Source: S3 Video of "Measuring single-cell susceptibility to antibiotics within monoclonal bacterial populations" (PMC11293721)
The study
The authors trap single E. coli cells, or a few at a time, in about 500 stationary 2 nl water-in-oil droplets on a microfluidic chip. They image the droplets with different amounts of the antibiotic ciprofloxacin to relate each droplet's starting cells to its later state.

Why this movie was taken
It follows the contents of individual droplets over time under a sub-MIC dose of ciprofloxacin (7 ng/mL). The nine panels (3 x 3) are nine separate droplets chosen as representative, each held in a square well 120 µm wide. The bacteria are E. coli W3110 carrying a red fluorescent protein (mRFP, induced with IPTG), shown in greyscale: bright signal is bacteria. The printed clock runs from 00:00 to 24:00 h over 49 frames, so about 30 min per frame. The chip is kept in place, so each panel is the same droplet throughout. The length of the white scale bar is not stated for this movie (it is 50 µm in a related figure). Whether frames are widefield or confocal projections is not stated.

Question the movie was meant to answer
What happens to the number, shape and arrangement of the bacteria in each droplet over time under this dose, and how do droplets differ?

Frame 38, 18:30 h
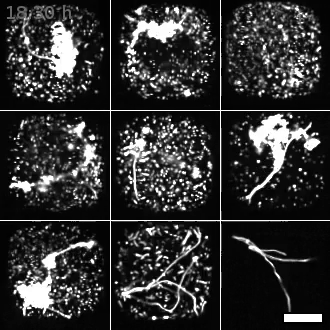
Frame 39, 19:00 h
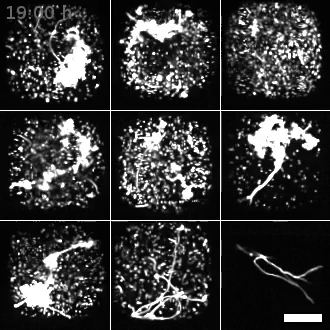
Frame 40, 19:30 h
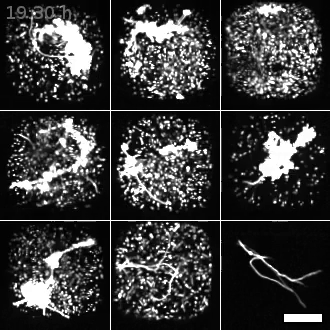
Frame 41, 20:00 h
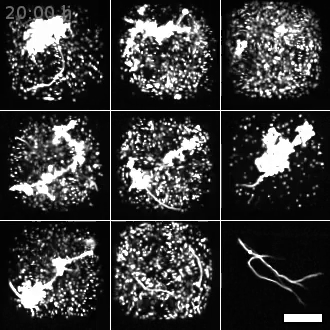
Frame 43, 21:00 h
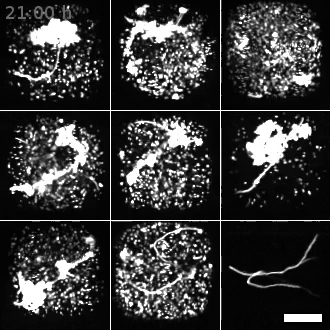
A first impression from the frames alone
Visible filament length falls while short cells surge, so undivided filaments may be converting into short cells. Seen: at 18:30-19:00 this droplet holds a fan or looped set of many long arms. At 19:30 it holds a smaller branched network, and from 20:00 only one or two long paths remain in view. Short cells rise from scattered to dense over the same period. Inference: new short cells may come from multi-site septation or repeated budding of filaments, not only from relatives that stayed short. The notes discuss hidden links between filaments but do not compare total filament length with the short-cell rise. Masking by dense cells, bundling and focus are serious alternatives, although the remaining paths stay clearly visible through the crowd.

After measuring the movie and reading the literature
Fewer long bacterial threads as short cells multiply
In one droplet the visible length of thread-like bacteria more than halves around 19 hours and stays low while short cells go on multiplying, but the movie does not show whether the threads were cut into cells, bundled together or buried in a clump.

First, what could not be tested. Frames are 30 min apart, cells move between them, and only flat projections are available, so no cut in a thread was seen and no lineage can be drawn; the authors say the same.

Under a low dose of ciprofloxacin E. coli stops dividing, grows into long threads, and may later make short cells again. In the bottom-middle droplet, visible thread length falls from 311-329 px at 18:30-19:00 to 152 px at 19:30 and 85 px at 20:00, and averages about 144 px from 22:00 onward. The first reader saw this correctly.

The crowd does not explain it well. When the earlier network is pasted over five later crowds, guided tracing still recovers 74-100% of it, against 30-64% with the crowd alone, in 10 of 10 overlays. The waypoints were mine, so this is not blinded.

Two parts of the claim are weaker. The loss is not steady: length climbs back from 85 to 199 px by 21:30, so some thread was only out of sight. And total bright area is just 3-16% above the growth of earlier hours, so I see no clear surge. The whole chip also dims at 17:00-17:30 and recovers by 19:30, though the target shows little of this.

Is the loss real? The bottom-right droplet holds threads and hardly any short cells. Its visible length swings from 252 to 79 to 216 px, so brief falls can happen without new cells. But it never shows a lasting fall like the target's: its lowest value in the same window is 0.69, against 0.45. This went against my first reading. One control droplet, measured by a different method, cannot settle it.

Other droplets point both ways. In top-right a thread disappears in an open field, with some mid-length pieces left. In the middle droplet a long thread becomes visible again, and in top-middle threads merge into a clump. The target also gains a clump that touches a thread end.

I narrowly favour some real loss by division (about 45%) over re-arrangement or burial (about 40%). Even then, a rough budget allows the lost thread to supply at most about a quarter of the new short-cell area (inference).

The paper already reports that elongated cells begin to produce offspring. The nearest paper shows filaments under sub-inhibitory ciprofloxacin budding short cells mainly at their tips; multi-site septation is known after ofloxacin. Only the mode of division here is open.

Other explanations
1. Re-arrangement only (bundling, overlap, tilt along the optical axis, or burial in a clump): about 40%. For: short-term swings in the filament-only droplet; rebound in the target; a bright clump appears at the left of the target from about frame 43 and touches a filament end at 44 and 49; in the top-middle droplet filaments merge into a clump, and in the middle droplet a long one is visible again later. Against: the lasting fall to 0.45 is outside the control's range, minimum 0.69. Bundling untested: 34-53% of late path pixels saturated.
2. Crowd masking alone: about 5%. Against: overlays recover 74-100%, null 30-64%. Scattering not simulated.
3. Focus or gain alone: about 5%. For: whole-chip dip and recovery. Against: the chip is brightening when the filaments go, and the stack is 120 um deep in 1 um steps.
4. Lysis: about 5%. No debris noticed, but not tested separately.
The strong form of the first reader's idea, that filaments supply most of the new short cells, is part of the 45% and I put it at about 10%, given the area budget.

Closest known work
NEAREST: PMC9839882 (opened, passages): E. coli under sub-inhibitory ciprofloxacin in a microfluidic device filaments for more than 4 h, then divides at one site every 60-120 min, mainly at tips, giving short cells that divide normally. Same: sub-inhibitory ciprofloxacin, filaments producing short cells. Differs: single cells tracked. Left as new: only a possible lasting fall of filament length late in a crowded droplet, cause unknown.
PMC6414640 (opened, passages): filaments after ofloxacin septate at multiple places along their length; differs, after drug removal.
PMC9233674 (opened, passages): UPEC filaments revert to rods, several rings at once; differs, infection-related.
PMC5061873 (opened, passages): restored FtsZ reactivates the septation sites; differs, genetic depletion.
PMC10410211 (opened, passages): DNA-free tip buds from ciprofloxacin filaments.
PMC11293721 (source, opened): filaments produce offspring at this dose, without the mode.
Bos 2015 (PMC4291622) could not be opened. Cayron 2023 seen only as a citation.

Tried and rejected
My first reading, re-arrangement as the main cause at 60%, was lowered to 40% because the lasting drop (0.45) is outside the control range (minimum 0.69). First line detector run gave no output. Loose detector rose to 811 px by joining rows of cells. Strict detectors gave no false length on the top-right crowd but missed visible filaments (0 px at frame 47) and recovered overlays erratically; taken at face value they fall from 172 px (frame 38, first setting) to 0-116 after it. Late arm width and intensity as a bundling test: spoiled by saturation and crowd. Piece size classes after about frame 39 and free-cell slopes after frame 38: objects merge. S1 and S2: resolution too low.

